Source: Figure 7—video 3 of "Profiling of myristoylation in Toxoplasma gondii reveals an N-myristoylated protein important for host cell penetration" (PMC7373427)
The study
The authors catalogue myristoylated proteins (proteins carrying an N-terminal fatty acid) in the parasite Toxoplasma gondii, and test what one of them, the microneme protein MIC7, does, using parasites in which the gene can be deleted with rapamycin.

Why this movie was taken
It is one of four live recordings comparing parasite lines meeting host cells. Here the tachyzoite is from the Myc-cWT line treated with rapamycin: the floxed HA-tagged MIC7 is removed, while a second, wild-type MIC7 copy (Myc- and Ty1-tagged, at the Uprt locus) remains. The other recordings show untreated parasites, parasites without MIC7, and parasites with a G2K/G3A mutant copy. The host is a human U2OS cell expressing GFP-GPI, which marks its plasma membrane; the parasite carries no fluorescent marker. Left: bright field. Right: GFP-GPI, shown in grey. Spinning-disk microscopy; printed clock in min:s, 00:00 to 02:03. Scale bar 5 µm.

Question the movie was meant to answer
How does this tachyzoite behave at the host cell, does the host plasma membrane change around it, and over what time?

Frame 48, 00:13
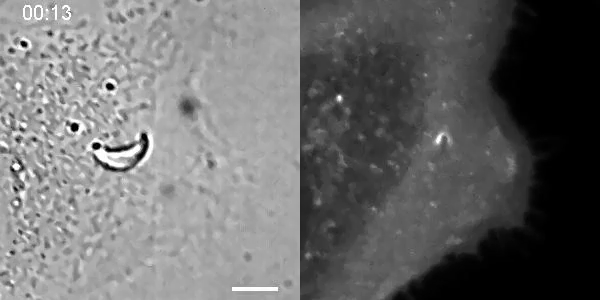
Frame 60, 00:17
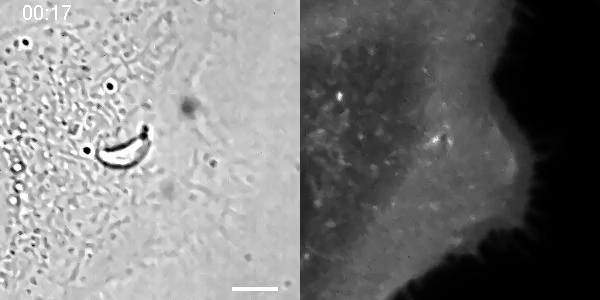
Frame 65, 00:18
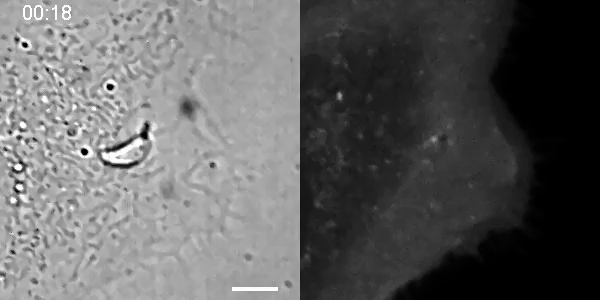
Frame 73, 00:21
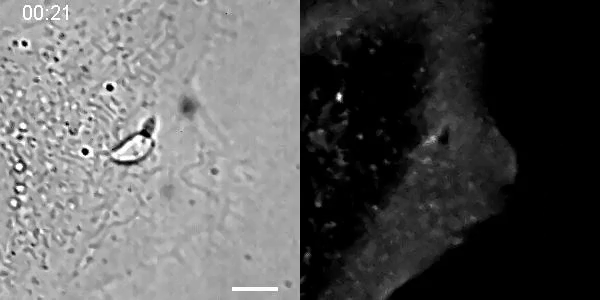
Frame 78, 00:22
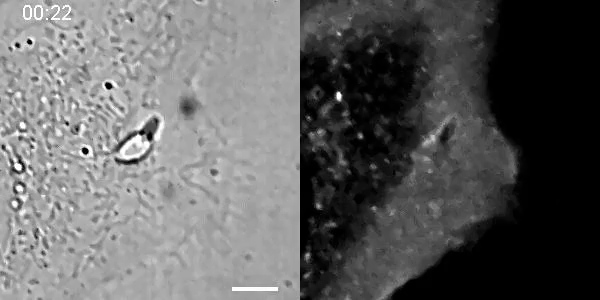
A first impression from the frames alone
The crescent's curvature changes side during entry, suggesting about a half-roll around the long axis. Seen in frames: facing along the rear-to-leading-tip direction, the parasite bulges to its right at 00:00, 00:06, 00:13 and 00:18. From 00:31 to the end, the enclosed crescent and its GFP-GPI rim bulge to the left. In between (00:21-00:27), the outside part looks like a plump oval with little curvature, as expected if the plane of the bend were pointing along the viewing axis. Established knowledge: tachyzoites have a fairly stable crescent shape and are reported to rotate while entering and to twist when the vacuole closes. Inference: the body rolled by roughly half a turn within the same seconds as it was drawn in. The notes said no full turn was visible and did not use this shape cue. A roll would link junction traction to a corkscrew movement and could load torsion into the membrane at the mouth. A true reversal of bending while squeezing is the main alternative.

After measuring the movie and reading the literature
Parasite's bend flips sides while it enters
As one banana-shaped parasite slides into a human cell its projected bend switches sides within about 20 seconds, probably because it rolls about half a turn like a screw, a behaviour already measured and published in 2014.

What is missing comes first: no movie here carries an off-axis parasite marker or 3D data, so roll cannot be shown directly. The pixels show a change in the projected bend.

A Toxoplasma tachyzoite is a banana-shaped cell. In this one event, it bulges to the right of its heading outside the host and as its tip engages. Enclosed in host membrane, it bulges left. I checked each distinct image, about one per 1.2 s. Hand-placed midlines pass smoothly from -0.25 of body length at 00:13, through zero at about 00:26, to +0.20 at about 00:34, with placement errors of 0.02-0.06. The host-membrane rim, traced automatically, is bent left from frame 86 to 108 in 30 of 30 perturbed tracings per frame. The trace is unreliable at frame 82 and after 103. By eye the left bulge lasts to the end.

The one untreated entry, video 1, is related but not identical. Its crescent bulges right outside and looks straight as the tip enters. Its rim then bends slightly left (up to +0.04) and finally right again (-0.04 to -0.07). The left phase is small and covers only the front part. So a side change at mid-entry is seen in 2 of 2 successful entries, weakly in the second; a lasting flip in 1 of 2. Of two aborted entries, video 2 seems to hold its bulge side while attached, but video 4 seems to swap it while deforming without entering. A swap alone therefore does not prove screw entry.

The best explanation is a roll of about half a turn, with its bending plane seen edge-on midway: about 75%. The smooth passage through a broad oval and published marker-based rotation favour it. Re-bending in the narrow ring or against the cell edge remains possible. Angle, direction, cause and membrane torsion are untested.

The source paper does not mention rolling or curvature side during entry in its text, Figure 7, both Figure 7 supplements or the reporting form. The phenomenon is nevertheless in print. Bichet and colleagues (PMC4316648) analysed 174 entries and described a change in curvature orientation accompanying screw-like motion, then a second, variable rotation ending entry. PMC9839348 treats rotation during invasion as established.

Verdict: a correct observation in one cell, a probable but untested mechanism, already known. What is left is a readout: the host membrane rim follows the parasite's bend without a parasite label.

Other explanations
1. True reversal of bending while squeezing through a fixed ring or against the cell edge, alone or with a smaller roll (about 20%). For: front turns right while the outside rear is nearly straight (frames 99-116); video 4 shows a tachyzoite deforming strongly with an apparent side swap; the vacuole lies beside the cell border. Against: generally stable crescent, published marker-based rotation. Not excluded by these pixels. 2. Tilt or focus effect (about 3%): refocusing is visible in the vesicles and some foreshortening at mid-entry, but tilt alone does not swap bulge side, and two channels agree. 3. Misread apex or bulge side (about 2%): the apex is followed continuously as the first part to enter.

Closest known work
PMC4316648 (Bichet 2014, BMC Biol; opened): same phenomenon. A section on 'typical changes in body curvature that are linked with two parasite rotations', from 174 apex trajectories; a change of curvature orientation accompanies the screw-like motion, and a second rotation of variable amplitude ends entry and is suggested to help vacuole fission. Differences: they use curvature of the apex path plus parasite fluorescence, in M2, HFF and Ptk-1 cells; here it is the body outline and host GFP-GPI rim in U2OS, one MIC7-complemented and one control entry. Left as new: only the readout and the line, no new biology. PMC9839348 (opened): says parasites rotate around the long axis during invasion (citing Hakansson 1999, Leung 2014, Pavlou 2018) and suggests torque at the attachment ring. Pavlou 2018 was not found in two searches and not opened. PMC5101828 (opened): host membrane tube rotates MyoA mutants; different. PMC7340009 (opened): no match for rotation or twist.

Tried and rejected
Automatic bright-field segmentation merged with vesicles and failed on the enclosed part; hand landmarks with a jitter test were used instead. Rim tracing leaked toward the cell edge in the main movie after frame 103 and at frame 82. A perturbation test of the rim traces was added; signs held in all frames except video 1 frame 201, the crossing. Aborted entries as negative controls: in video 2 the bulge side looks constant while attached (frames 75-335) and changes about when it withdraws; in video 4 it seems to switch between frames 98 and 111 without entry. The latter speaks against using a flip as a sign of successful entry, so that was not claimed. Roll direction and torsion could not be tested.

